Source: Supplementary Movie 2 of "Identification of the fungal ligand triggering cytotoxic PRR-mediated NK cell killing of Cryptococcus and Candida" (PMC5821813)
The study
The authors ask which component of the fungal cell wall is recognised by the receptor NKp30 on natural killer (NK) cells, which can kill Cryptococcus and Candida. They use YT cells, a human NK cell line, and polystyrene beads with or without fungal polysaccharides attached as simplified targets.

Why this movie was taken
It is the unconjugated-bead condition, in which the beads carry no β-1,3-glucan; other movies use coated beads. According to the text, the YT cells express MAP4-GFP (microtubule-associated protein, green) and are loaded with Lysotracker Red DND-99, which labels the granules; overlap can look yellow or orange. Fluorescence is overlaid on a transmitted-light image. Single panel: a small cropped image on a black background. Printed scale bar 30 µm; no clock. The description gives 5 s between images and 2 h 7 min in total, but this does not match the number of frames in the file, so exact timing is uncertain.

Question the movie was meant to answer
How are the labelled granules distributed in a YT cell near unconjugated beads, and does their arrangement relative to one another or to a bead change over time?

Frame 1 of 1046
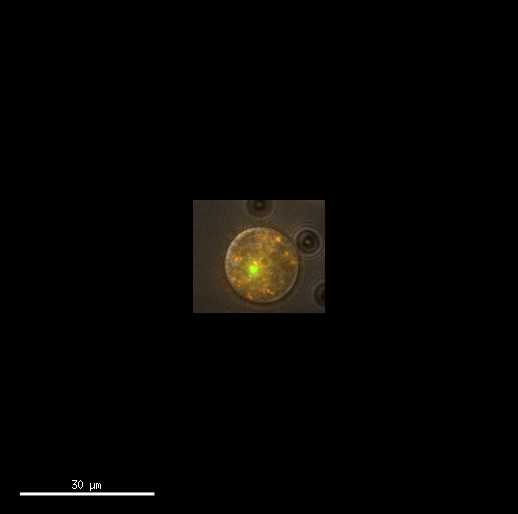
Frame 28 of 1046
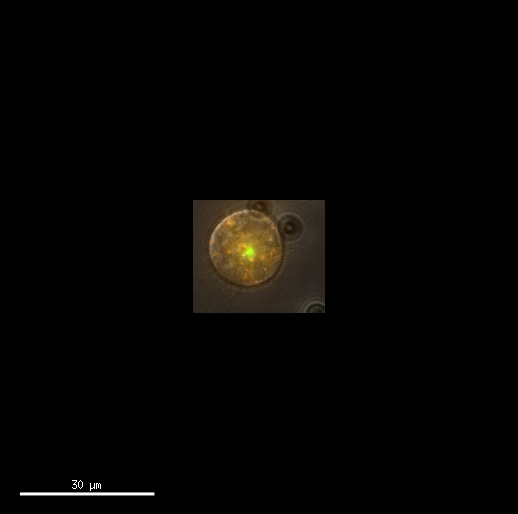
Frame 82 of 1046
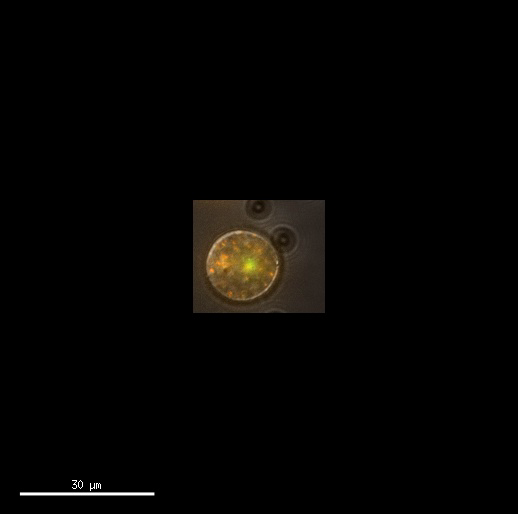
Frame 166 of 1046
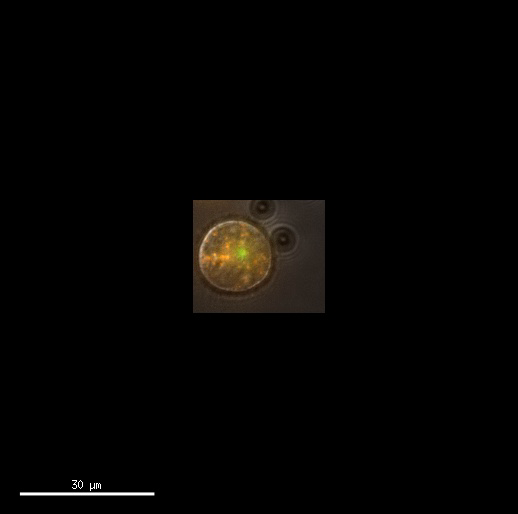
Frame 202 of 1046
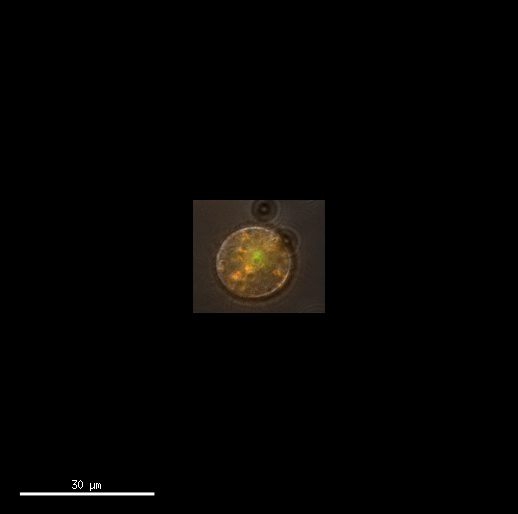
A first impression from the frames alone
Early 'dispersed' granules may partly be an end-on view of a cell that already has its granules and MTOC on one side of the nucleus. Seen: with the MTOC near the middle (28, 60, 247-299), Lysotracker puncta surround it. When the smooth nuclear region lies to one side (120-150, and clearly from 388-505), the MTOC is eccentric and most puncta lie on its side. The side-on layout appears between 358 and 403, while the cell is loose and rolling. Inference: one fixed 3D layout, an MTOC-centred granule cap over one side of the nucleus, would look scattered when viewed down the MTOC axis and segregated from the side. Some apparent dispersal and gathering, and the MTOC's apparent change from the bead side to the far side, could then be viewing angle. This affects any granule-MTOC distance taken from one plane of a round cell. Rim puncta on several sides at frame 1, with an off-centre MTOC, suggest it cannot explain everything.

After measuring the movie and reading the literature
Granules look scattered even from the side
In the one natural killer cell filmed here, granules still look scattered in a stretch of early frames where the cell appears side-on, so an end-on view alone does not explain the early scatter, although how much the cell's turning contributes could not be measured.

What could not be tested comes first. There are no z data, rolling could not be separated from internal flow, and the rigid-body bound does not exclude one fixed layout within frames 1-505 (early 56-154 degrees, 440-505 20-75 degrees). Everything below concerns one cell.

A loose lymphocyte-like cell can turn, and a one-sided arrangement then looks different from different sides. The first reader proposed that the early dispersed granules of this YT cell are partly an MTOC-centred cap seen end-on. The description is partly right: the MTOC lies near the middle early (1.4-2.5 um off-centre) and to one side later (about 3.0-3.8 um), and after about frame 400 most Lysotracker signal shares its side. But at 105-160 a nucleus-like region lies to one side and the MTOC opposite, so the cell appears side-on, yet only about half the granule signal (0.46-0.61) is on the MTOC's side. At 40-105 the brightest granules lie mostly opposite it.

The reader's plot gives no dependence of granule-MTOC distance on MTOC offset early (4.20 um centred, 4.39 um eccentric). Comparing side-on frames, 105-159 with 405-505, the MTOC-side share rises from 0.47 to 0.90 and weighted distance falls from 4.90 to 3.72 um. Against this, counted puncta change little (distance 5.59 to 5.66 um, share 0.58 to 0.67, frames to 510) and resemble a dispersed shell that merely turns. Other evidence for turning is the correlation of share with MTOC offset (rho 0.48) and a blurred MTOC at 240-360; a sharp MTOC while central at 1-60 and 385-411 speaks against a cap.

In movie 3 a compact cluster stays compact when central. In movie 4 granules are at both poles in an early side view and later near the MTOC (by eye). None of 5 movies shows a cap that looks scattered end-on, but most cannot test it.

I therefore reject an end-on cap as the main explanation and leave the weaker statement, that turning alters apparent distances, as likely and unmeasured. Real rearrangement is the best reading at about 60%; its cause is untested.

The paper plots granule-granule and granule-contact distances, not MTOC distance or orientation. Scattered granules in resting NK cells are already described (PMC11844255), and so is the need for Z-stacks (PMC5897431).

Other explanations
1) A fixed MTOC-centred cap seen end-on (the reader's explanation in full): about 7%. For: share and MTOC offset correlate up to frame 505 (rho 0.48); the MTOC is blurred at 240-360 while only 1.8 um off-centre (area about 200-230 px), as tilt predicts; at about 1-25 the granule centroid and MTOC are on the same side (cosine near 1). Against: dispersed side-on frames 105-160; granules opposite the MTOC at 40-105; MTOC sharp while central at 1-60 and 385-411 (area about 80-105 px), if focus stayed near the equator.
2) A fixed, already dispersed shell that turns, with little rearrangement: about 25%. For: counted puncta hardly change, and the toy shell gives shares of 0.53-0.70 and distances of 5.2-6.2 um over all tilts, close to the counted values early and late. Against: weighted shares of 0.9 late and below 0.4 at 40-105, and the side-on comparison.
3) Focus, bleaching or dye change hiding dim granules: about 8%. For: green falls early and fewer puncta are found later (14-16 to 8-11). Against: it does not by itself put early bright granules opposite the MTOC.

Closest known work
Nearest: PMC11844255 (opened). Resting YTS cells have granules scattered in the cytoplasm with no clear association with the MTOC; they converge on activation. Same: dispersed state, MTOC-centred later state. Differs: adhered cells, deliberate activation; here a loose cell near plain beads. What is left as new: only an unproven one-cell hint of one-sided gathering in a control.
PMC2943471 (opened): 3D tracking of granules in unstimulated NK cells, the kind of 3D data needed; no orientation test in the passages read.
PMC5897431 (opened): review stating that Z-stacks are needed for side-on synapses and that wide-field Z resolution is poor; the same general caution, in T cells.
PMC9088006 (not opened; abstract): convergence on activation.

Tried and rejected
First crop was empty. Rolling by regression of MTOC on cell displacement (slopes 0.55-0.81) and by patch registration: uninformative, dominated by centre error. My earlier reading that the rigid-body ranges do not overlap was too strong: they overlap for 440-640. Equal-weight puncta: distance unchanged, so no claim of robust convergence. Background-free weights favour haze around the MTOC; repeated with subtraction and exclusions. Main-movie re-analysis in a check gave implausible offsets and is not used; its movie-3 spread (1.81 um central and eccentric) is only supporting. MTOC tracking jumped at about 640-662 and 765-782. Merged channels bleed into each other.

